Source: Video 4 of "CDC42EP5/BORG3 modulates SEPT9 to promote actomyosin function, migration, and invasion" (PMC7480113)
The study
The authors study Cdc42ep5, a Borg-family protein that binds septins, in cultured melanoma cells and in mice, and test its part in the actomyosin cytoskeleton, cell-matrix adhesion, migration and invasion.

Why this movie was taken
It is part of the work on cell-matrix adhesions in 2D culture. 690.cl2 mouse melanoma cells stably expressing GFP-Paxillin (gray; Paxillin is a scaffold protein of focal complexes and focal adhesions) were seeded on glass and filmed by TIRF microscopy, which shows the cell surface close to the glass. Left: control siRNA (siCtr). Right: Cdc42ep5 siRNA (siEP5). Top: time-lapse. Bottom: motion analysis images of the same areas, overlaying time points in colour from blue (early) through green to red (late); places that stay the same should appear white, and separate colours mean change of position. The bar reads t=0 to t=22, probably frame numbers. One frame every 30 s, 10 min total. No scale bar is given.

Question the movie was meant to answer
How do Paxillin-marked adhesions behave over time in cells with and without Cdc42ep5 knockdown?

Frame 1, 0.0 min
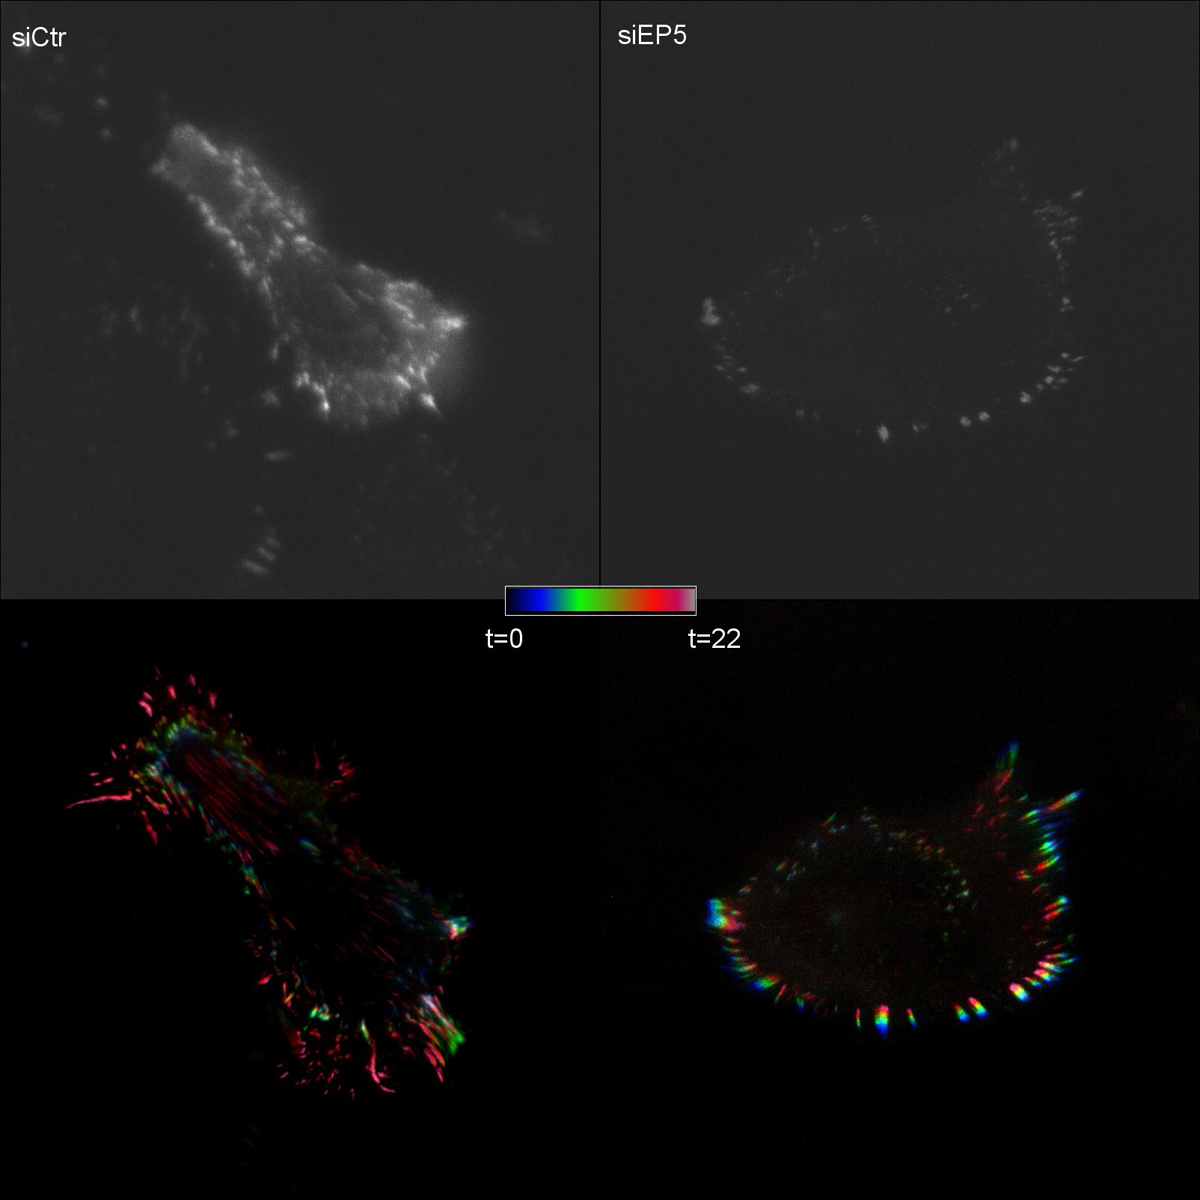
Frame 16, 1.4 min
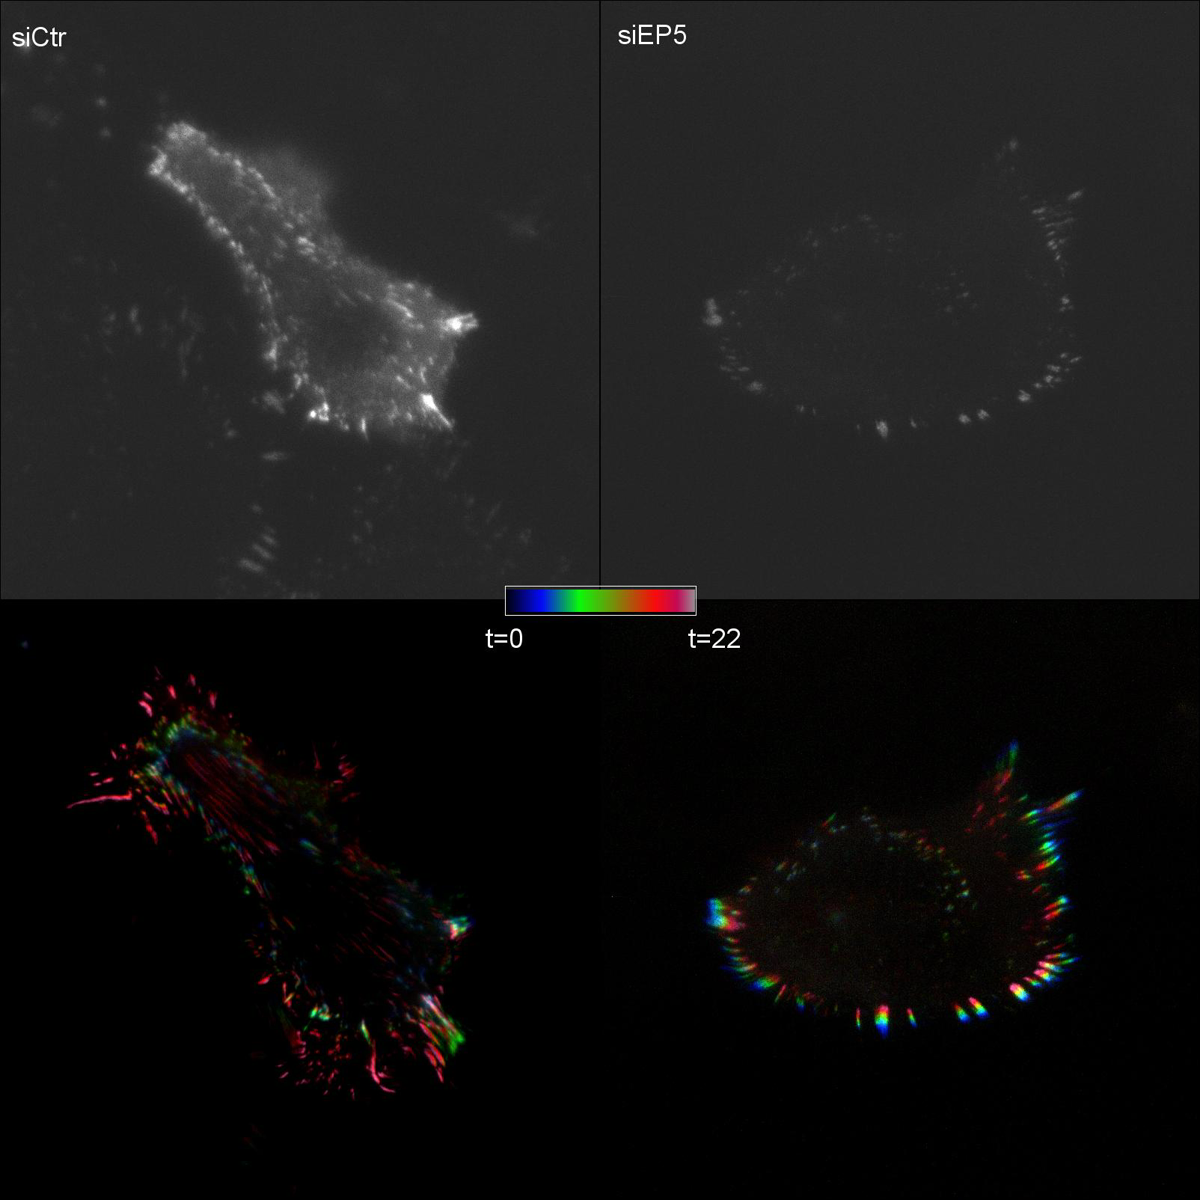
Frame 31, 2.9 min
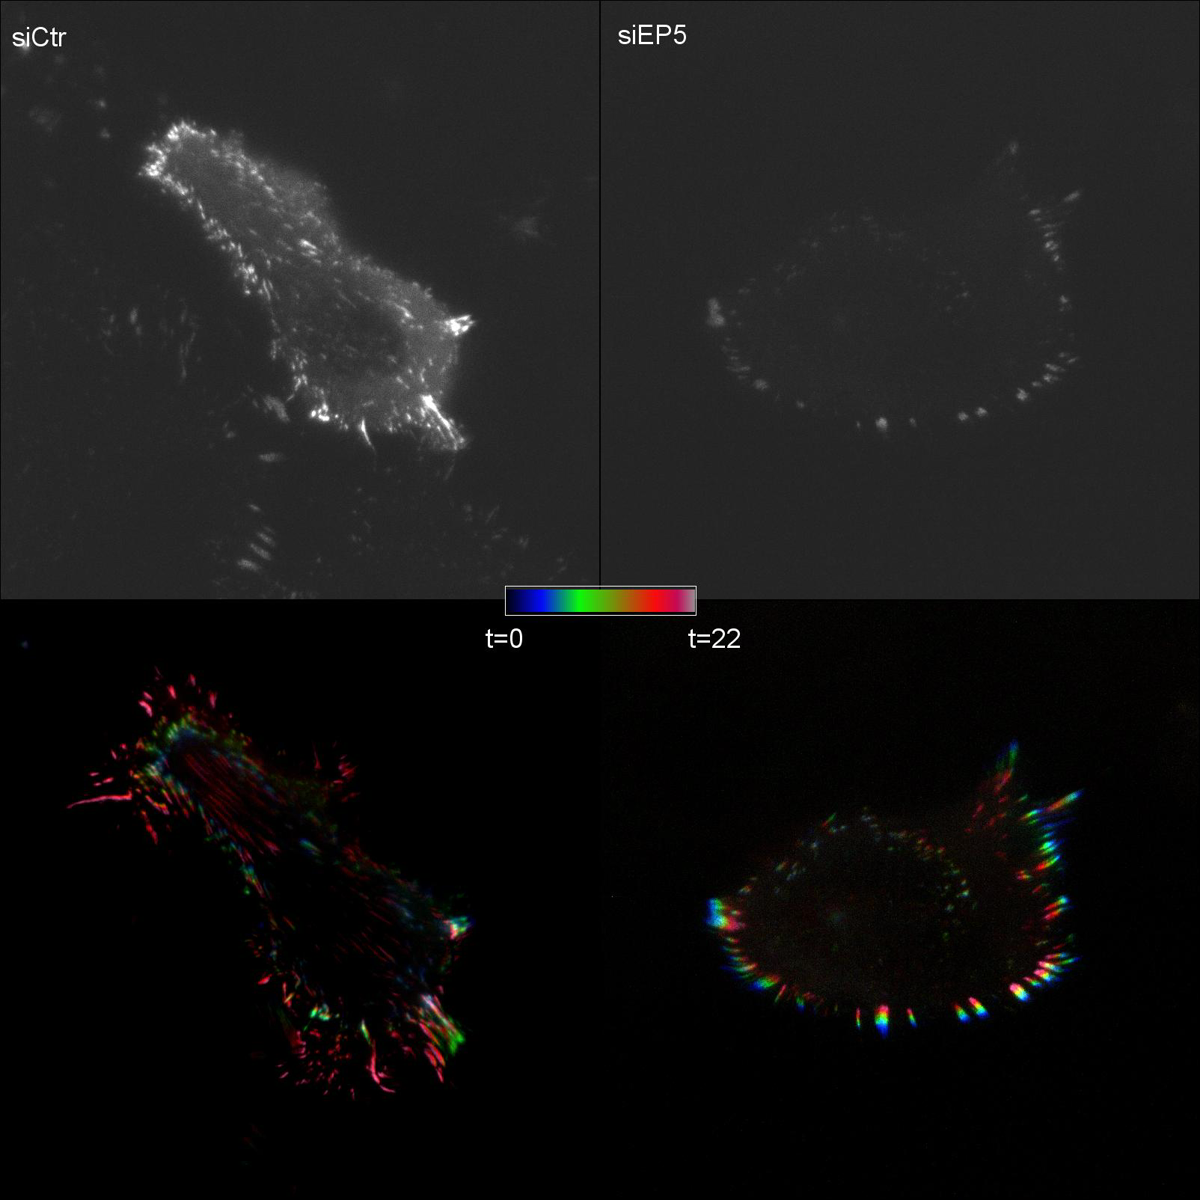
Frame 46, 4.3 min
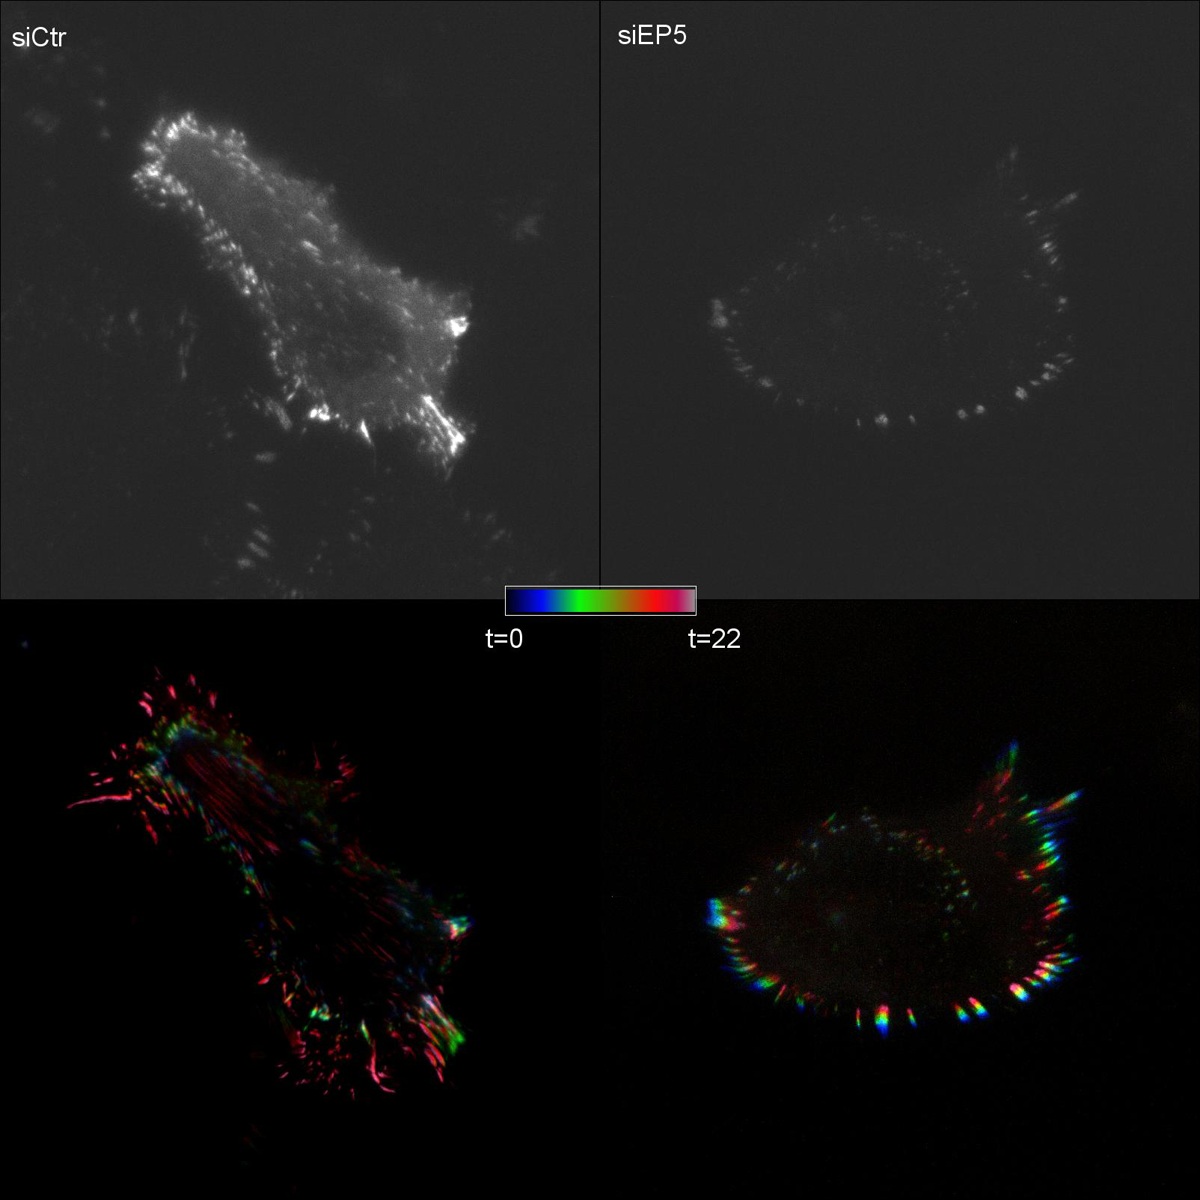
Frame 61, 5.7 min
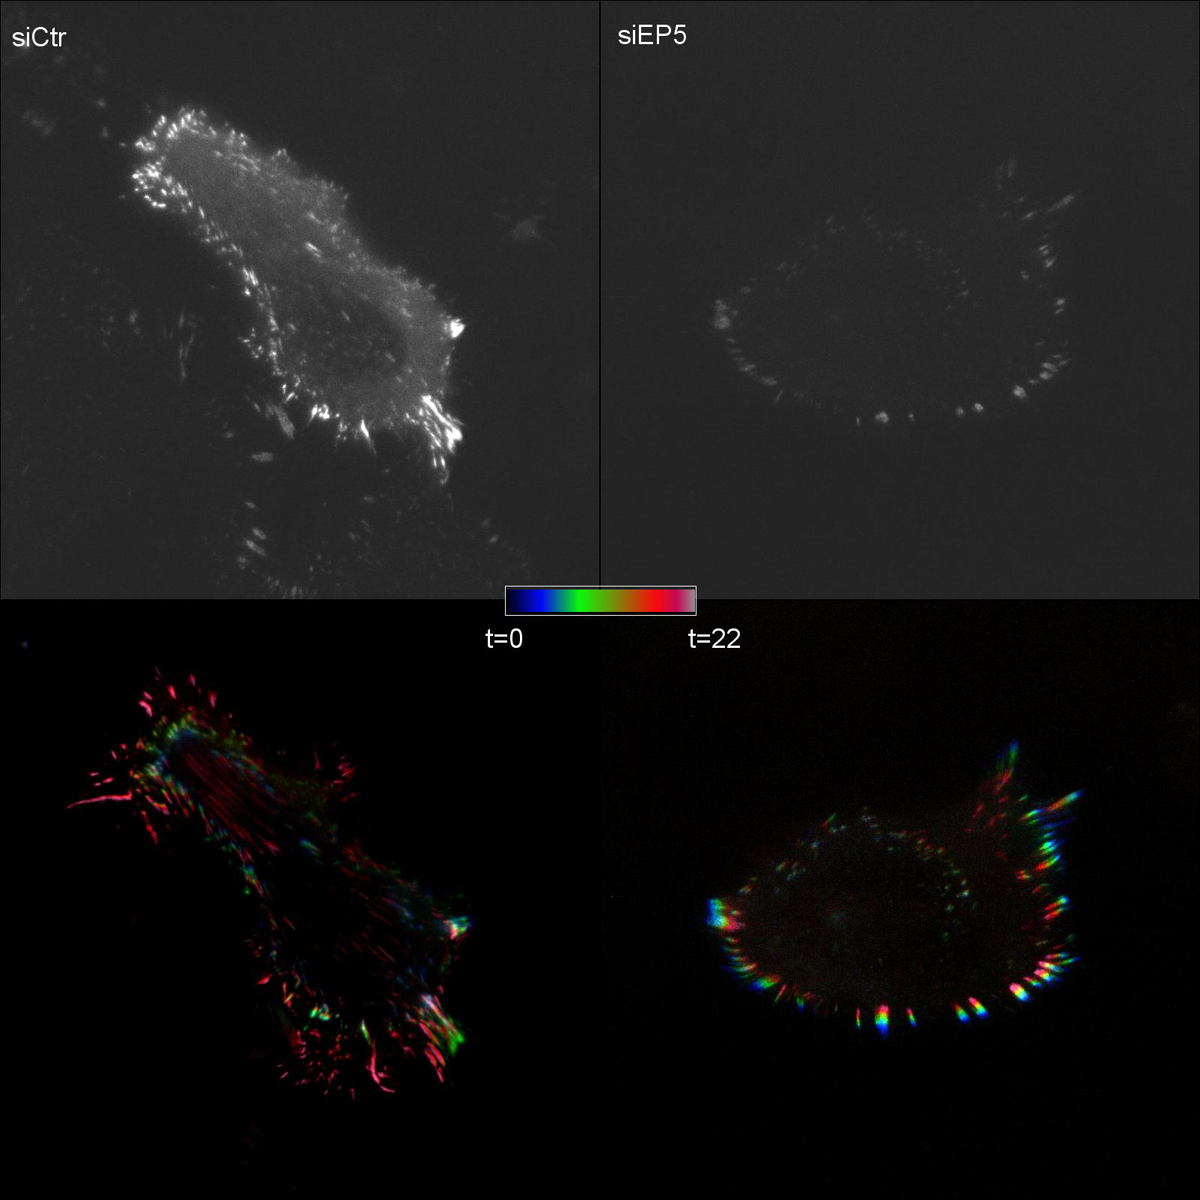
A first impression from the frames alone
Knockdown rim plaques slide inward together for ten minutes while remaining plaques. Seen: plaques on opposite sides move toward each other, so stage drift cannot explain it. The motion map shows ordered early-outside, late-inside tracks around the rim, with longer displacement at the two ends than along the bottom. Most plaques keep their identity. Known: weak coupling of integrin to matrix or actin lets adhesions slide in other cells. Inference: a contracting cortex may drag a ring of slipping contacts, so the cell may still contract yet hold poorly. Whole-cell rounding or light damage is an alternative.

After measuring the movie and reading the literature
Knockdown cell's "static" adhesions actually move inward
In the one melanoma cell filmed after Cdc42ep5 depletion, adhesion spots along its left, bottom and right edges move steadily inward for ten minutes although the paper calls them static, but adhesions of a dim cell in the control field move about as fast, so the movie does not show that the knockdown causes it.

The tests that would tie this behaviour to Cdc42ep5 are missing: there is one knockdown cell, no rescue in this assay, and no actin, force or integrin signal. The comparison that could be made, with dim cells in the control field, went against a knockdown effect.

What is seen is firm for that one cell. Over 22 time points, 40 of 40 long adhesion tracks on its left, bottom and right rim move inward, at side averages of 0.66-0.99 px per 30 s, while 12 upper-left and inner tracks show no net inward motion. An independent detector that also keeps short tracks gives 62 of 65 inward. Opposite edges converge, so drift is not the cause. Speed is steady from the first interval.

Parts of the first report do not hold. The two ends do not move farther than the bottom, and the ring is incomplete. Plaques do not generally keep their size: 13 of 26 stayed within 0.67-1.5 of their starting area. Tracked survival to the end is 25 of 59 overall and 15 of 24 for bright plaques. Isolated bright plaques do travel with both edges moving.

The likely reading is edge retraction carrying adhesions along, as ordinary cells do. Streaks left at the upper right fit this, but the cell outline itself could not be measured well. Whether integrins slip on the glass or paxillin exchanges directionally is untested. In the control field, the six plaques first present at the lower-centre site move at 0.65-0.96 px per image, and kymograph slopes overlap those of knockdown plaques beside a motionless speck. Other control sites are slower, and pooled speed is higher in the knockdown, but one cell is withdrawing while the other spreads. Survival does not separate the conditions: 25 of 59 against 13 of 40.

The paper says the knockdown adhesions "appeared static over time", citing this movie and Fig. 3F. Fig. 3F shows ordered coloured bands at the knockdown rim, which under the authors' colour rule means movement. "Static" may have meant failing to elongate; as a statement about position it does not fit this cell.

Centripetal movement of whole adhesions is long known: GFP-Paxillin adhesions were shown moving inward with the same colour coding, at about 100-190 nm/min elsewhere, and faster when integrin anchoring is weakened. The uncertain scale here gives 0.18-0.47 um/min. What remains new is small: a known behaviour in one Cdc42ep5-depleted cell, and a correction to one sentence. Matched retracting edges in control, knockdown and rescued cells would decide the rest.

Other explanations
1. Knockdown-specific weak coupling, with slipping plaques pulled by the cortex: about 15%. For: after knockdown the paper finds zyxin-positive adhesions lost, smaller adhesions and slightly more peripheral F-actin. Against: similar speed at a siCtr site; no survival difference; n=1; the paper's model is low actomyosin.

2. Light-induced retraction: about 10%. For: GFP TIRF without a low-light control. Against: full speed from the first interval, while the bright control cell spreads. Earlier damage cannot be excluded.

3. Whole-cell rounding or contraction for another reason, such as early division: about 4%. For: convergence. Against: upper-left edge stays; no later frames. Untested.

4. Drift, magnification or focus change: under 1% as the sole cause. Opposite edges converge, inner spots do not; control specks moved 1.4-1.8 px in total.

5. Display artefact or repeated frames: excluded for the motion; repeats are regular holds, and my overlay reproduces the authors' colour order.

6. Successive new plaques mistaken for one: possible at the crowded right rim and for faint spots; unlikely for isolated bottom plaques with continuous bands.

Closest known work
Nearest, PMC2684528 (opened): GFP-Paxillin adhesions in motile and non-motile ECV304 cells move centripetally, shown with the same rainbow/white time coding, at 0.0434 um/min, stated to be about 3-fold below 3T3 fibroblasts (citing Smilenov 1999, not opened). Same: whole adhesions move inward in ordinary cells. Differs: slower, other cells, no Borg loss.

PMC8007706 (opened): a beta3 integrin mutant gives fast inward sliding with actin, rescued by strengthening ligand binding or paxillin coupling. Differs: cause tested.

PMC5187410 (opened): cites about 100 nm/min in stationary fibroblasts and measures about 190 nm/min.

PMC11077590 (opened): SEPT9-knockout fibroblasts lose actin bundles and have band-like actin at the membrane; lower SEPT9 goes with smaller adhesions. No sliding in the passages read.

PMC4210437 (Dolat 2014, septins and adhesion maturation): not readable, so septin-specific adhesion motion there is unchecked.

Left as new: only that one Cdc42ep5-knockdown cell shows this known behaviour, contrary to the paper's word "static".

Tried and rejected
My first draft proposed that knockdown plaques survive while sliding whereas control ones break up. Tested and dropped: initial spots tracked to the end were 25 of 59 in the knockdown rim and 13 of 40 in dim control cells; bright ones 15 of 24 and 2 of 4. The control set mixes still and sliding spots.
"Constant size" was also dropped as a general claim (13 of 26).
The upper-left control site is blurred at first and resolves into three plaques, so it is weak support; lower-centre is the main control case. Other control dim sites moved less: 14 of 18 mid-left tracks were below 0.5 px per image.
A check gave no output and was rerun as a check. Phase correlation on blank knockdown background was unusable, and one control "zero drift" region included the static border. The affine fit (16 tracks, residual 4.8 px) was not used. The upper-right kymograph readout jumped between plaques. Pooled medians were faster in knockdown (0.83) than siCtr (0.38 px per image); this favours a difference but compares a retracting with a spreading cell, so it cannot be assigned to knockdown.

